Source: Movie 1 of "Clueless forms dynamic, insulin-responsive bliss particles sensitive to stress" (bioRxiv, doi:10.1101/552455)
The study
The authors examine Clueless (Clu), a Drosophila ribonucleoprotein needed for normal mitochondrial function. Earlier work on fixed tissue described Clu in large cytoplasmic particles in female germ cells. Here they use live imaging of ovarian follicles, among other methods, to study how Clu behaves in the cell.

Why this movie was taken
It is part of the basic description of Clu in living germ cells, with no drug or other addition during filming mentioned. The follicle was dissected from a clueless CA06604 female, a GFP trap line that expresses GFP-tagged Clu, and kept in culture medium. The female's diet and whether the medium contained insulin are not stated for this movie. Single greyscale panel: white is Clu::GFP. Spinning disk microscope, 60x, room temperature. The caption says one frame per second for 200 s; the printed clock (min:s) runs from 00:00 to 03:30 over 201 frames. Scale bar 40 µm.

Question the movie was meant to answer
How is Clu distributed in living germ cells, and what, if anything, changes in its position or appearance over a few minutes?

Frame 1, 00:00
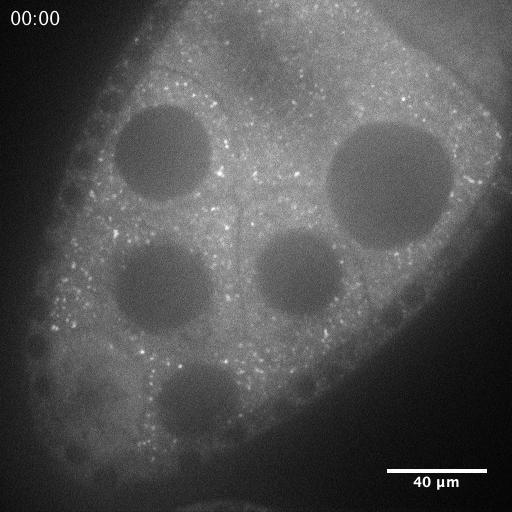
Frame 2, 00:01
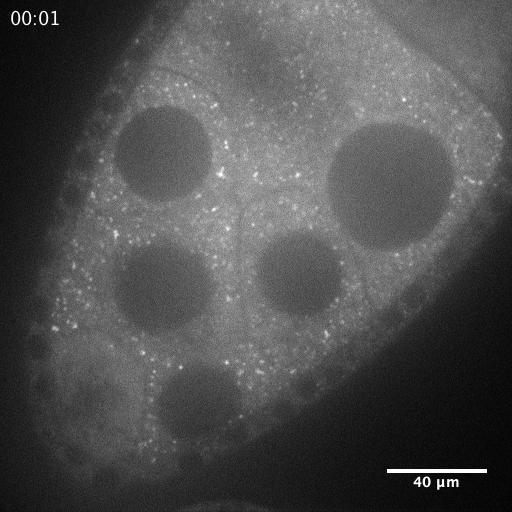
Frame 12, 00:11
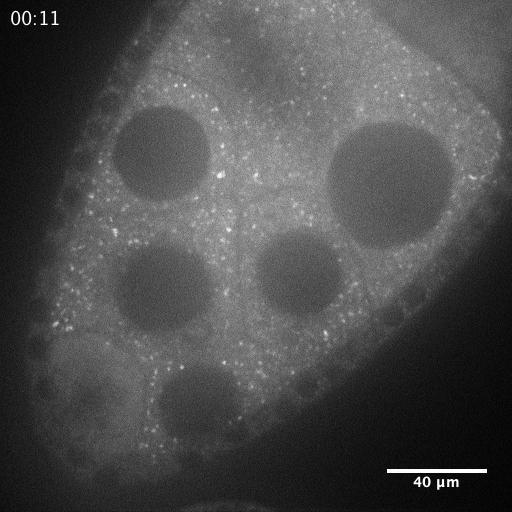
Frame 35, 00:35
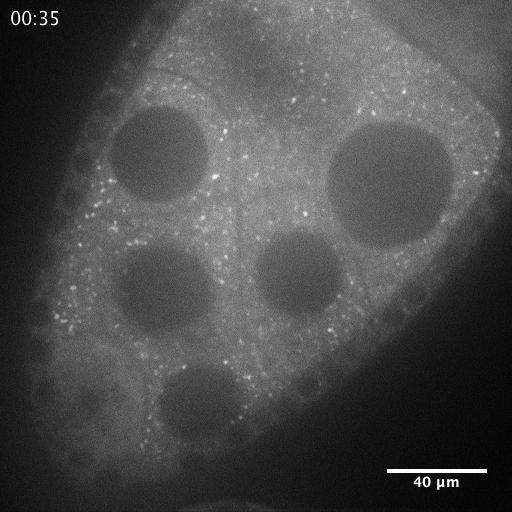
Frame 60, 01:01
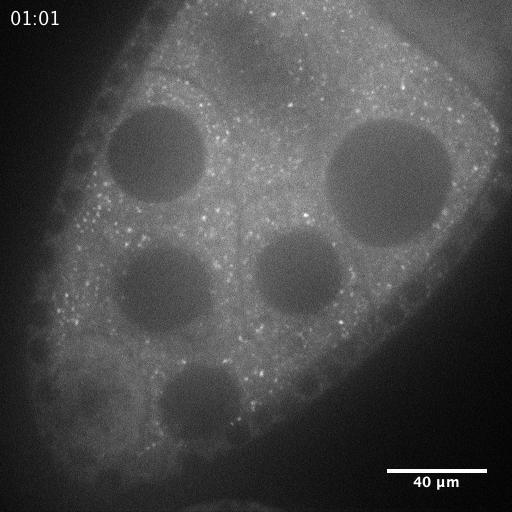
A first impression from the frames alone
The same perinuclear site gathers Clu particles again and again, although each group is short-lived. Seen: a doublet and clump occupy this flank at the start. A tight group forms by 01:28 and is bright at 01:41, then thins. A fuzzy group is present at 02:17, and an oblique row at about 02:35. The groups arise within a few micrometres of one another relative to the nucleus, while other parts of the nuclear surface stay sparse. The notes treat each gathering as a separate episode, but a place that persists while its particles turn over suggests an unlabelled landmark. Inference: it could be a microtubule-dense zone, a mitochondrial or ER patch, or a place where tracks meet. Chance remains possible because particles are dense and I picked the site by eye.

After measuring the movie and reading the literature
One drifting particle crowd, not a recurring site
Protein particles beside one nurse-cell nucleus do crowd together, but they form one crowd lasting about two minutes with particles drifting in and out, and a spot this busy somewhere around that nucleus is what chance placement would give.

Tests that cannot be run come first: no movie of this cell has depth or a second label, so whether a structure lies at this spot is untested. What can be tested is whether the same place refills repeatedly, and whether it is busier than chance.

The groups are real. They are visible in unregistered frames and, at 133-139 s, unmarked in the authors' Figure 1A of this same cell. After correcting for movement of the nucleus, their history is simpler than described. A doublet sits there at the start and drifts off; the spot is nearly empty at about frames 21-26. Particles then arrive, and brightness stays above half its maximum without a break from frame 57 to 193 before declining. The four later gatherings are thus one episode, so there are at most two occupations. The bright clump of the first frames lies about 14 um away.

When the group appears to thin, its peak falls while the haze beneath stays. I first took this for a focus change, but spots elsewhere fell only about 11% while the flank fell 33%, and the flank recovered when the others were dimmest. So a plane-wide focus shift is not the explanation; single particles changing depth may contribute.

Particles do turn over: 13 track segments visit the site, and kymographs show them entering and leaving. But the place is not exceptional. By duration it ranks third of 17 non-overlapping sites round this nucleus. With tracks placed at random angles, some site in the arc is at least as busy in about a third to nearly nine-tenths of shuffles (p 0.32-0.87). The same test found a planted site in 6 of 8 simulations, so a weaker preference could be missed.

Two results lean the other way. Treated as chosen beforehand, the flank is above the shuffled median, with p = 0.066 and 0.115, but it was chosen by eye. Its haze is the highest in the shell over the whole movie by one measure, though not by another. A brief local patch therefore remains possible.

The busiest sites at the four other nuclei measured in this movie range from 0.33 to 0.66 of frames, against 0.54 here; under colcemid, one of four nuclei has a 154-frame group, so long duration alone does not imply traffic on tracks.

The paper describes particles as mostly stationary or streaming, with about a tenth directed, and nurse-cell advection is known. These could produce such a crowd; that link is inference. What remains new is only the description of one crowd at one nucleus.

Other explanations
1) Focus change: one group leaving and re-entering the plane. For: at frames 113-121 the peak falls 65.9 to 38.5 while haze stays at 13.3; fitted radius grows about 3%. Against: a plane-wide change does not explain it, since between frames 101-108 and 117-124 flank contrast falls 0.204 to 0.136 (33%) but spots elsewhere only 0.209 to 0.185 (about 11%), and the flank recovers at 149-156 when spots elsewhere are at their dimmest; particles also move in x-y. Single particles changing depth remain possible. About 10% as the whole explanation.
2) Fixed unlabelled landmark (microtubule-rich zone, mitochondrial or ER patch, track junction). For: turnover while the patch lasts about 140 s; microtubule bundles between nurse-cell nuclei in another follicle (Fig S1A); Clu particles touch mitochondria (Fig 1F); p = 0.066 uncorrected. Against: little there in frames 1-30 and decline by frame 201; two sites hold longer; a long-lasting group also occurs at 1 of 4 nuclei under colcemid, so duration alone is not evidence of a track junction. The paper reports no particular association with ER. About 13%.
3) Display or registration artefact. Against: checks and Fig 1A. About 2%.

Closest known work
Nearest: the source preprint 10.1101/552455 (opened, passages): same cell, same group pictured, motion classes described; no site claimed. PMC8896832 (opened, passages): cortical dynein glides microtubules and drives cytoplasmic advection in nurse cells, moving even inert particles (robust at stage 9); a possible mechanism, but Clu is not mentioned in the passages read. PMC11370489 and PMC12136168 (opened, passages): Clu particle assembly and translation inhibitors; no perinuclear gathering site in the passages read. PMC7196838 (CLUH granules in hepatocytes; not opened, abstract opening only). Left as new: only the measured description of one two-minute crowd at one nucleus.

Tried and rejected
Threshold segmentation of the nucleus was off-centre; replaced by circle fit. Band-pass occupancy was contaminated by a ring at the nuclear edge; replaced by local maxima. My first reading that the mid-movie thinning is plane-wide defocus was weakened by the spots-elsewhere check. Cannot be run here: 3D imaging and labels for mitochondria, microtubules and ring canals. Shuffling moves tracks independently and does not model shared flow; a preference weaker than the planted one could be missed.

